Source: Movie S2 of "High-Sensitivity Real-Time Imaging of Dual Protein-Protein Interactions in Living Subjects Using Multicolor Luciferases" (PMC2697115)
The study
The authors build split-luciferase probes, in which two luciferase fragments give light when the proteins fused to them interact, and test them in cultured cells, mice and living Xenopus laevis embryos.

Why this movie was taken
To follow the interaction of Smad2 with Smad4 (TGF-β signalling) in one developing embryo. mRNAs for CBRN-Smad2, Smad4-McLuc1 and Venus were injected at the 2-cell stage; the embryo was kept 24 h at 13°C, then imaged in 1 mM D-luciferin. Grey is Venus fluorescence, showing the embryo's shape; pseudocolour is bioluminescence from the probe pair (colour bar 2000 to 6000, purple low, red high), overlaid in a single panel. Bioluminescence exposure was 5 min. The printed clock runs from 000:00 to 008:00, read as hours:minutes (about 15 min per frame if evenly spaced); the caption says 12 h, so total duration is uncertain. The scale bar is unlabelled in the movie; it is probably 1 mm, as in the matching figure.

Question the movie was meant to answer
Where and when does bioluminescence from the Smad2–Smad4 probes appear in the embryo, and does it change during development?

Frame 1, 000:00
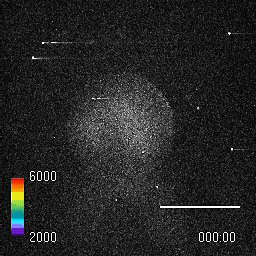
The subject is a single Xenopus embryo, probably near the onset of gastrulation after 24 h in the cold, whose cells have been given mRNAs for the two Smad probes and Venus. In early frog embryos, Nodal-related and other activin-like ligands activate serine/threonine kinase receptors that phosphorylate Smad2. Smad2 then binds Smad4, and the complex enters nuclei, where it works with partner transcription factors to switch on target genes (PMC11964751), including mesoderm and endoderm genes.

Here Smad2 carries the N-terminal fragment of a click beetle luciferase and Smad4 carries the complementary McLuc1 fragment. When the Smads associate, the fragments can reconstitute an enzyme that oxidizes luciferin using ATP and oxygen. Light therefore reports complex formation, but it also scales with probe abundance, substrate entry and tissue depth.

At this point the embryo gives only a faint, rounded glow about 1.3 mm across if the bar is 1 mm, as expected for an embryo of this age. Its cells are too dim to resolve, so the stage cannot be confirmed. No part of it reaches the coded range above 2000. The glow is captioned as Venus, but it has the grain and particle hits of a long camera exposure, unlike the smooth Venus image in the authors' companion Smad1 movie. It may therefore be partly or mostly probe light too weak to be coded. The lack of coded light does not show that Smad2–Smad4 complexes are absent; probes may still be accumulating, or luciferin still entering.

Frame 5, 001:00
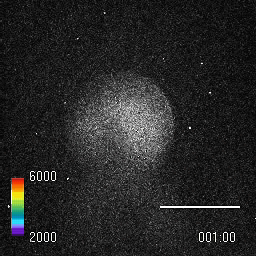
The embryo's cells are becoming brighter, with one flank gaining most, but no light yet reaches the coded range. The glow above background rises by nearly half over the hour, almost all of it in the first 45 minutes. One flank gains about half again in brightness, while a smaller domain across a dim gap rises at first and then slips back by 001:00. The surroundings darken only slightly, so most of the gain comes from the embryo itself.

If this glow is Venus, continued translation and chromophore maturation could explain the rise. If it is largely faint probe light, as its grain suggests, the same rise would reflect accumulating Smad2–Smad4 complexes, growing amounts of probe, or luciferin entering the tissue. Nothing in this hour separates these.

The two domains could reflect unequal inheritance of injected mRNA, since RNA placed in a 2-cell embryo spreads poorly and passes to descendants of the injected region. Yolk, pigment or tissue shifting in depth could also dim the gap; no groove or blastopore can be identified. The lack of coded light therefore cannot be read as silence of TGF-β-family signalling.

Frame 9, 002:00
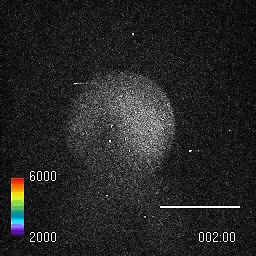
The embryo's glowing tissue is probably changing position, while none of it reaches the coded range. The brightest domain holds its level but shifts slightly toward the nearby edge over the hour. The smaller domain and the gap beside it each fade by nearly a fifth, yet the embryo's outline barely moves, so this is not simple drift.

Gastrulation movements could do this: in Xenopus, surface cells spread by epiboly while mesoderm and endoderm move inside, carrying labelled descendants to new positions and depths. A slow roll of the whole embryo inside its vitelline membrane would look much the same, and without resolved cells or a blastopore I can't choose between them.

The embryo as a whole no longer brightens. If luciferin were still flooding in and the glow were mainly probe light, a general rise would be expected, so either entry has slowed, the glow is largely Venus, or labelled tissue has moved deeper.

One coded pixel beside a bright speck is probably detector noise. In the companion Smad1 movie, coded light begins at about two hours, so luciferin entry alone need not hold the signal back this long, if the two embryos were handled alike.

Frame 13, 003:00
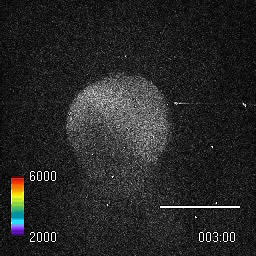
The embryo is reorganising or turning its glowing tissue, still with no light in the coded range. The flank that dominated dims by about an eighth while the opposite shoulder brightens by more than half over successive frames, until a continuous crescent curves around a dimmer region. The embryo's edge sharpens along that shoulder, and a shallow dent there, clearest midway through the hour, is mostly smoothed out by the end.

The opposing changes, with almost no change in the embryo's total, suggest that tissue is being repositioned rather than everything becoming brighter. Epiboly and internalisation could spread labelled cells around dim, yolky or less-labelled tissue, and the transient dent hints at real shape change. A roll that brings a labelled flank into view remains equally plausible without cell tracks. The earlier gap was therefore not a fixed border between two inherited domains, though unequal mRNA inheritance may still contribute.

If the glow includes faint probe light, new Smad2–Smad4 complexes forming on the shoulder as they are lost on the flank could give part of the same exchange. The movement of the dent and edge makes repositioning the simpler reading, but the two could occur together.

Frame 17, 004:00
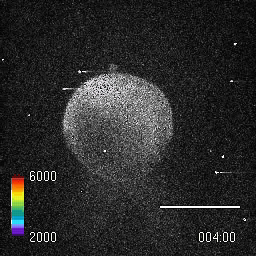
The embryo is rounding up, and cells on its brightest shoulder are beginning to give Smad2–Smad4 probe light above threshold. Fine dark speckle appears there from about 003:30–003:45 and persists at 004:00; it marks single pixels passing 2000, which are coded so dark that they show as dots within the brightest tissue. The rise is gradual, because that shoulder had already been brightening for more than an hour, so this is a threshold being crossed rather than a sudden switch.

Accumulating Smad complexes, more probe protein, luciferin entry or labelled tissue nearer the surface could each lift it past the limit. The glow of the embryo above background also grows by about a quarter over the hour, along the shoulder, the adjacent rim and the opposite flank, but hardly in the interior. A purely uniform gain in luciferin therefore fits less well.

The embryo's poorly defined end fills in to complete an almost circular outline, slightly wider than before. Epiboly, which in Xenopus thins and spreads the ectoderm around the yolky interior, would fit wider coverage, but a roll or better focus could also contribute.

A small, faint mass appears just outside the embryo within the first quarter hour and then stays in place. It is probably a few shed cells or leaked material held near the vitelline membrane, rather than a developing structure.

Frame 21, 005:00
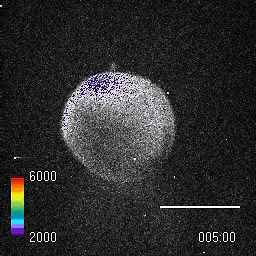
The embryo's shoulder cells are raising their Smad2–Smad4 probe light further past threshold. The speckle becomes about four times as dense over the hour and is clearly coded signal by about 004:45. The patch widens along the embryo's surface while signal emerges along the adjacent rim; only scattered pixels cross threshold elsewhere. This gradual local rise fits accumulating Smad complexes, perhaps in cells responding to a Nodal-related or activin-like ligand. In Xenopus, Smad2 phosphorylation begins dorsally before gastrulation and spreads to the marginal and ventral sides (PMC11964751), but no landmark here identifies the shoulder's fate or the stage.

More probe protein, luciferin entry or tissue nearer the surface could give the same rise, and the most heavily injected descendants would cross threshold first. Coded pixels arise only where the grey has already become brightest, and the one grades smoothly into the other. This supports the suspicion that the grey is largely sub-threshold bioluminescence rather than Venus alone. The faint glow elsewhere in the embryo is then probably weak probe light too, so the shoulder stands out by degree rather than by being the only place where the Smads meet.

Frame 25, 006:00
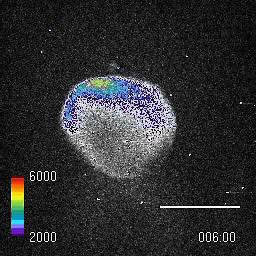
The embryo's cells are making Smad2–Smad4 probe light at a steadily rising rate. The patch that first crossed threshold climbs at each quarter hour, from near 2000 to past mid-scale (roughly 4500). Its core stays on the same shoulder while weaker signal extends down both flanks, forming an arc beside a dimmer interior. A fixed core argues against rolling as the main cause and fits accumulating Smad complexes, probably driven by Nodal-related or activin-like ligands.

The widening arc need not mean that the ligand is spreading: if all cells brightened in proportion, weaker neighbours would cross threshold later. The grey also brightens at the opposite end, so more probe protein or luciferin may contribute embryo-wide. The signal's abrupt, straight lower limit on both flanks is probably an overlay edge, not a tissue boundary.

Meanwhile the embryo flattens along the bright side and tapers opposite, losing the roundness of 004:00. Gastrulation movements could reshape it this way, but no blastopore or axis is visible to confirm that.

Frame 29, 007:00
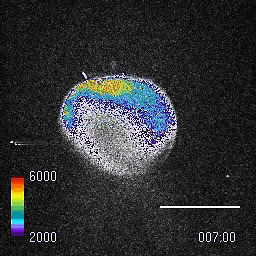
The embryo's Smad2–Smad4 light is still rising, but the increase is moving from the core to the flanks and the interior. The core cells climb from roughly 4500 to about 5000 in the first half hour, then nearly level off while their bright patch lengthens. The flank beyond the patch keeps gaining, filling in from sparse threshold crossings to continuous signal near 3000, and a separate small peak appears on the opposite rim by 006:45 and reaches nearly 5000 at 007:00.

My 006:00 idea of proportional brightening therefore fits less well, though unknown background limits the comparison. Flank cells may be responding later to Nodal-related or activin-like ligands, while the core's complexes approach a balance between formation and loss, or its probe or luciferin becomes limiting. Labelled tissue moving along the flank could also contribute, but the nearly steady outline argues against a large roll.

The interior remains dimmer than the arc but is brightening too, by about a third in the grey, which probably includes sub-threshold probe light. Its cells may carry less probe or lie beneath light-absorbing yolk, and so lag behind rather than stay silent. This wide gain leaves room for an embryo-wide contribution from probe or luciferin on top of any regional signalling. Dark speckle along the rim toward the tapered end shows that cells there are crossing threshold too.

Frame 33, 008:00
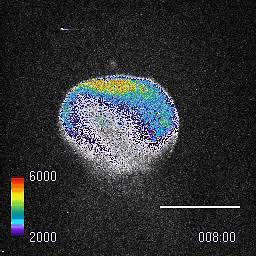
The embryo's Smad2–Smad4 light is nearing a plateau in its core while cells along the neighbouring flank and in the interior still catch up. The core holds near 5000 all hour. Its bright patch extends along the flank, where the brighter signal rises from about 3300 to near 3600, with a local high spot by 008:00. Cells of the dim interior now begin to cross threshold, and sparse crossings spread along the opposite rim toward the tapered end.

The small opposite-rim peak, close to 5000 at 007:00, fades after about 007:30 to roughly 3600. Complexes there may be dissociating or being lost, or a few bright cells may have moved deeper; either way, a uniform rise in luciferin cannot explain the pattern alone.

In Xenopus, Smad2 phosphorylation spreads from dorsal to marginal and ventral tissue, and feedback antagonists later lower it in the same order (PMC11964751). A levelling core beside a rising flank resembles part of that sequence, but the core does not clearly fall and no landmark shows that it is dorsal. Uneven probe inheritance remains equally possible, because the grey is not a clean measure of probe dose.

The tapered end blunts slightly, with little other reshaping.

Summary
In early frog embryos, Nodal-related and activin-like ligands lead to Smad2 phosphorylation. Smad2 then binds Smad4, and the complex regulates mesendoderm genes. Here the binding can also rebuild a luciferase from the two probe fragments.

The embryo glowed faintly from the start but gave no coded light for about three and a half hours, while its glowing tissue shifted, perhaps through gastrulation movements or a roll. The glow is captioned as Venus, yet it is as grainy as a long exposure and turns into coded signal where it is brightest, so it probably includes much sub-threshold probe light. One shoulder brightened from about 002:00 and first crossed threshold at about 003:30–003:45, as the embryo became nearly round; clearly coded light followed by about 004:45. The shoulder rose to roughly 4500 by 006:00 and levelled off near 5000 between 007:00 and 008:00, while the neighbouring flank kept gaining and formed a broad arc. The dimmer interior brightened as well and began to cross threshold by 008:00. A small peak on the opposite rim was highest near 007:00 and faded after 007:30. The embryo meanwhile lengthened along its bright side. Accumulating Smad complexes fit this, but rising probe or luciferin could contribute.

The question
The movie answers this partly. Probe light passes the display limit first on one shoulder (speckle from about 003:30–003:45, coded by 004:45), then extends into an arc along both flanks (006:00), and is widest at 008:00, when the core has levelled off. The signal therefore changes in strength and distribution as the embryo changes shape.

Three things remain unsettled. No blastopore or axis is visible, so neither the stage nor the responding germ layer can be named. The uncoded early frames mean only "below 2000"; weak probe light was probably already present, so the true onset is unknown. Regional signalling cannot be separated from uneven probe dose, luciferin entry or depth, because there is no non-interacting or full-length luciferase control and the grey is not a clean Venus measure. The companion Smad1–Smad4 movie is no such control, but its light is also regional, in two opposite patches, as uneven inheritance of the injected mRNAs could produce.

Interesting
1. The core levels off while its flank and interior keep rising (006:00–008:00). Flank cells may respond later, or core probe may be limiting. In Xenopus, Smad2 phosphorylation spreads from dorsal to ventral and is later reduced in that order (PMC11964751), which this resembles only in part, since the core does not clearly fall. I am fairly sure of the pattern but unsure of the cause. Phospho-Smad2 staining of staged embryos, and imaging with Smad2 lacking its C-terminal phosphorylation sites or with the receptor inhibitor SB-431542, would test it.

2. The opposite-rim peak rises and fades within about an hour and a half. Complexes may have dissociated there, or cells may have moved inward. Confidence is low, since the peak is small. Co-injecting a spectrally distinct full-length luciferase and tracking labelled nuclei would separate these.

3. The embryo goes from nearly circular at 004:00 to about 1.2 times wider than tall at 008:00, lengthening parallel to the bright arc. This could be early axis elongation by convergent extension, which activin-like signals can induce in explants. The companion Smad1 embryo also becomes oblong, about 1.15 times by 009:00, so the change probably belongs to development at large rather than to this probe pair. I am confident of the shape change but not its cause; turning could mimic it. Imaging from two angles, with and without SB-431542, would test the link.

